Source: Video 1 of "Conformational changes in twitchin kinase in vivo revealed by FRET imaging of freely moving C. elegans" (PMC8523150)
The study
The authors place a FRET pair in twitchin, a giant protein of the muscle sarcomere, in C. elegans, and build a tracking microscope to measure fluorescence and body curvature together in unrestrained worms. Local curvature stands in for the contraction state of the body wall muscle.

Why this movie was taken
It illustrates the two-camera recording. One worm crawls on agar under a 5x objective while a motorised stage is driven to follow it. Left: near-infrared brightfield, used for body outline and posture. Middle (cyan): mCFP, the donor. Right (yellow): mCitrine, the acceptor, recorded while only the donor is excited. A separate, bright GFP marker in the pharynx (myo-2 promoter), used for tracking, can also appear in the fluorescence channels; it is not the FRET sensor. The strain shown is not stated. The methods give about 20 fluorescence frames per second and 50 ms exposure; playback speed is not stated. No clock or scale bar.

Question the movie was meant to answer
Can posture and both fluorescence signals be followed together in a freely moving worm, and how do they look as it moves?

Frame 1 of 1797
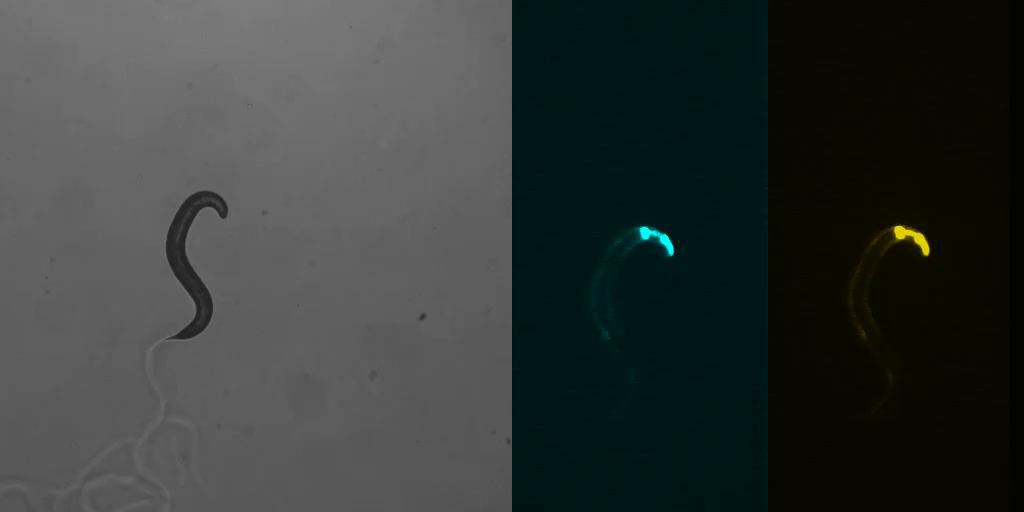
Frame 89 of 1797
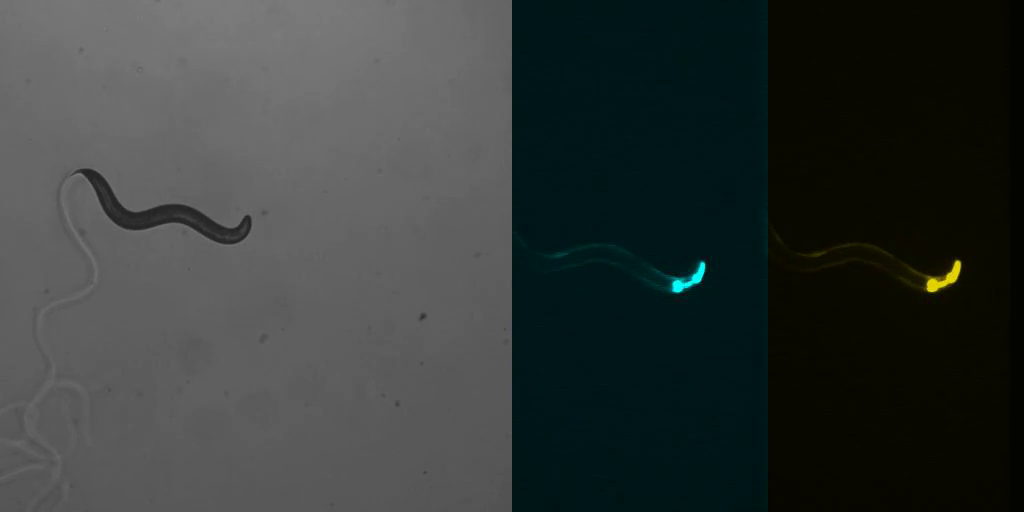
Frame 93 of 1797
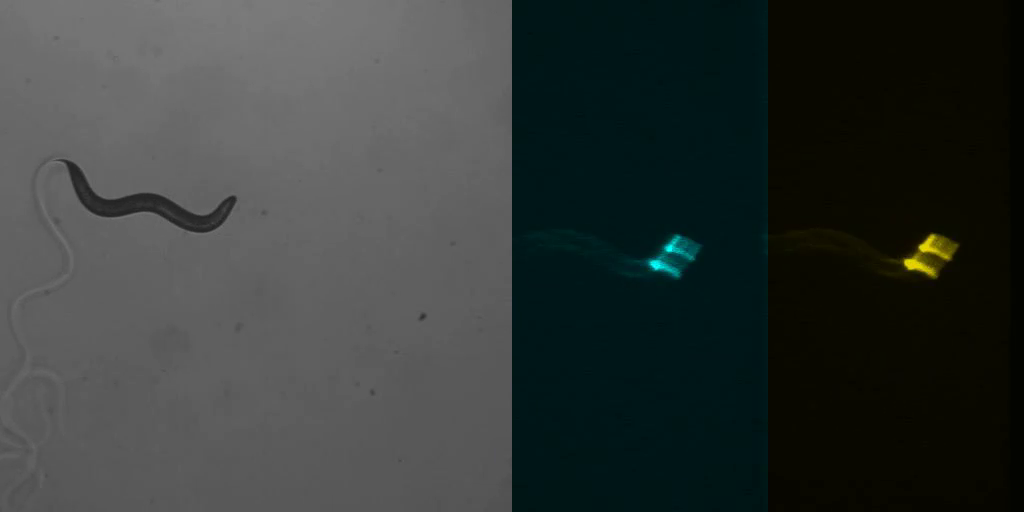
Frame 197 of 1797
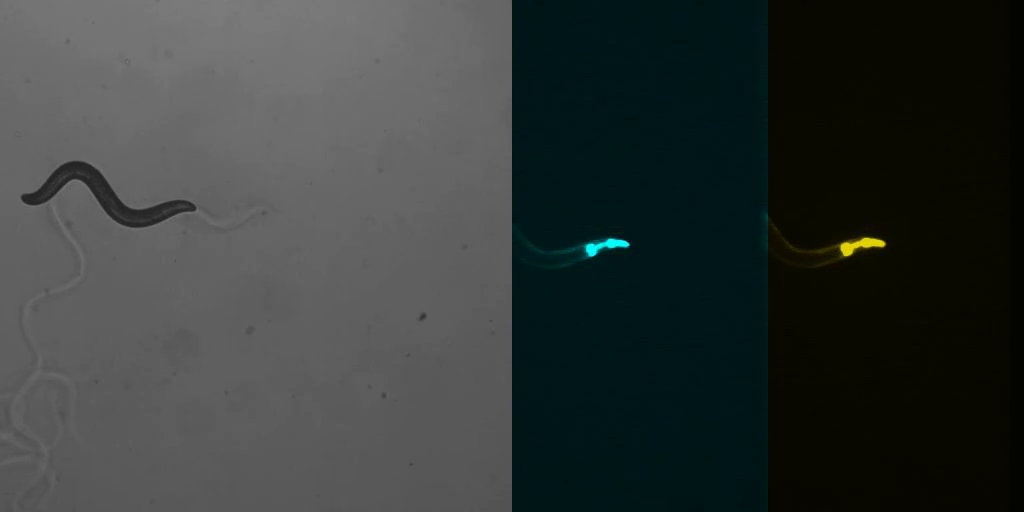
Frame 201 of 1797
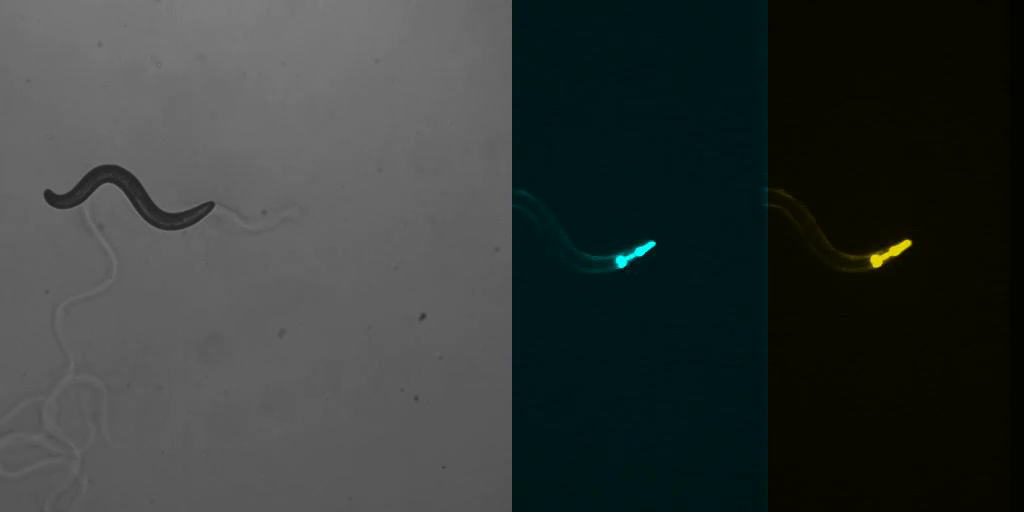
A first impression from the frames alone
Deep forward steering bends go to one side, omega loops to the other. The three omega loops (257, 924, 1643) all curl toward the same body side. The deepest bends made while crawling forward curl the opposite way: the hook at frame 1 that reorients the worm, the swing at 462-514, the hooks at 1129-1149, the U at 1335 and the final hook at 1797. Shallower extra-deep swings toward the omega side do occur, mainly just after omegas (around 411 and 1027) and in the corrective stretch near 1283. If omegas are ventral, as known from other work, this worm would reorient ventrally after reversals and dorsally without them. That would suggest separate side-biased circuits, or a slow rebound that offsets the ventral turns. This is one animal with few events, so chance or a fixed body bias remains possible.

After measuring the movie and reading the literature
Worm's sharp turns and deep bends, opposite sides
One worm made 3 of 3 sharp loop turns toward one side, probably its belly, and its five deepest forward neck bends toward the other, but its forward bends were balanced overall and the contrast could be chance.

This rests on one worm, and the tests that would settle it (many worms with the vulva marked, silenced head motor neurons) cannot be run on this movie. The one statistical test available falls just short of significance and weakens as more bends are counted.

The first reader saw three omega loops curl one way and the deepest forward bends curl the other. I traced the midline, fixed the head from the bright pharynx and measured signed curvature.

The omega half holds in 3 of 3 loops. Each follows a reversal, starts with a neck bend of about 190-200 degrees to the same side and turns the animal by 158-186 degrees. A fluorescent spot just behind mid-body lies on the omega side. The sensor plasmids use the myo-3 promoter, known to be active in vulval muscle, so that side is probably ventral. This is inference: that side is brighter in general, and averaged brightfield showed no vulva. Ventral omegas are well known.

The forward half is weak. The 5 deepest of 39 neck bends are all anti-omega (p=0.053), but two are consecutive cycles, and the count falls to 5 of 6 (p=0.19) and 6 of 8 (p=0.25). Nearer the head it is 4 of 5 (p=0.34), and at the nose 4 of 8. Mean bends are 99 degrees on both sides, and 7 of 14 cycles are deeper on each side. The omega-side swings the reader called extra deep are of normal size.

Heading drifts anti-omega in 3 of 4 forward segments, by 45, 32 and 127 degrees; the fourth, short and just after an omega, goes the other way. Together the three undo well under half of the omega turning. A decaying rebound is disfavoured, because the deepest bend of the third run comes about 360 frames after the loop opened, after two cycles biased the other way. Published escape responses drift ventrally after the omega.

What is seen is a side contrast between three omegas and five neck bends. Separate circuits, rebound, a personal bias and local cues are untested as causes. The likeliest reading is known ventral omegas plus spontaneous steering that happened to go mostly the other way. The nearest paper, PMC5030097, assigns dorsal reorientation to delta turns; only a possible dorsal excess of deep forward bends would be new. In the source paper I opened Figs 3-6 and the reporting form, not the figure supplements; none discusses turn side.

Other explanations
Rival 1, real dorsal compensation for ventral omegas (side-biased circuits or slow rebound), about 12%. For: 5 of 5 deepest neck bends, 3 of 4 heading drifts. Against: in run 3 the deepest bend comes about 360 frames after the loop opens, after two cycles biased the other way (1141-1255), unlike a decaying rebound; segment 4 goes to the omega side; in published escape responses the post-omega segment reorients to the SAME side as the omega (-0.12 pi and -0.90 pi). The hook at frame 1 precedes every filmed omega, though earlier turns are unseen. Circuits untested.
Rival 2, a fixed curving bias of this animal, about 15%. For: same sign in 3 of 4 segments. Against: mean bend per cycle has a confidence interval including zero; reversals turn it by only +4, -1 and -15 deg. Unequal transgene brightness is not evidence of unequal force.
Rival 3, response to a local cue (excitation light, food, own tracks), about 8%; untested.
Rival 4, head/tail or mirror tracking error, under 1%: head assignment unambiguous, kymograph bands continuous.

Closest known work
Nearest: PMC5030097 (opened). Omega and delta coils are both ventral; dorsal reorientation comes from over-turning (delta), on a symmetric background of shallow turns, with rates that avoid navigational bias. Same: ventral coils, offsetting the ventral bias. Differs: the offset is by delta turns, not deep dorsal forward bends, and the post-omega drift in escape is ventral. Left as new: only the possible dorsal excess of the deepest forward neck bends, unproven here.
PMC3614513 (opened): tyramine/SER-2 deepens ventral omegas; DD or VD ablation gives dorsal or ventral circling. Differs: manipulated animals.
PMC13246447 (opened): dorsal and ventral post-reversal turn sequences, ventral bias (462-554 ventral against 99-150 dorsal). Differs: passages read do not test deep forward bends.
PMC6010301 (opened): trp-1 trp-2 mutants circle ventrally; wild-type turning angle 1.71 deg. Differs: near-unbiased wild type on average.
PMC4653917 (opened): reversal-omega against curve avoidance; cites a 137 deg ventral omega. Differs: stimulus driven.
PMC3818405 (opened): directional persistence; suggests turn information may feed back. Differs: no bend side.

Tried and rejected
First segmentation gave no output, replaced by a median-over-time background. Brightfield averaging did not show a vulva. Mean amplitude bias: none. Nose bias: none. Ten searches showed no paper reporting dorsal deep forward bends offsetting ventral omegas; open papers only, titles and abstracts.

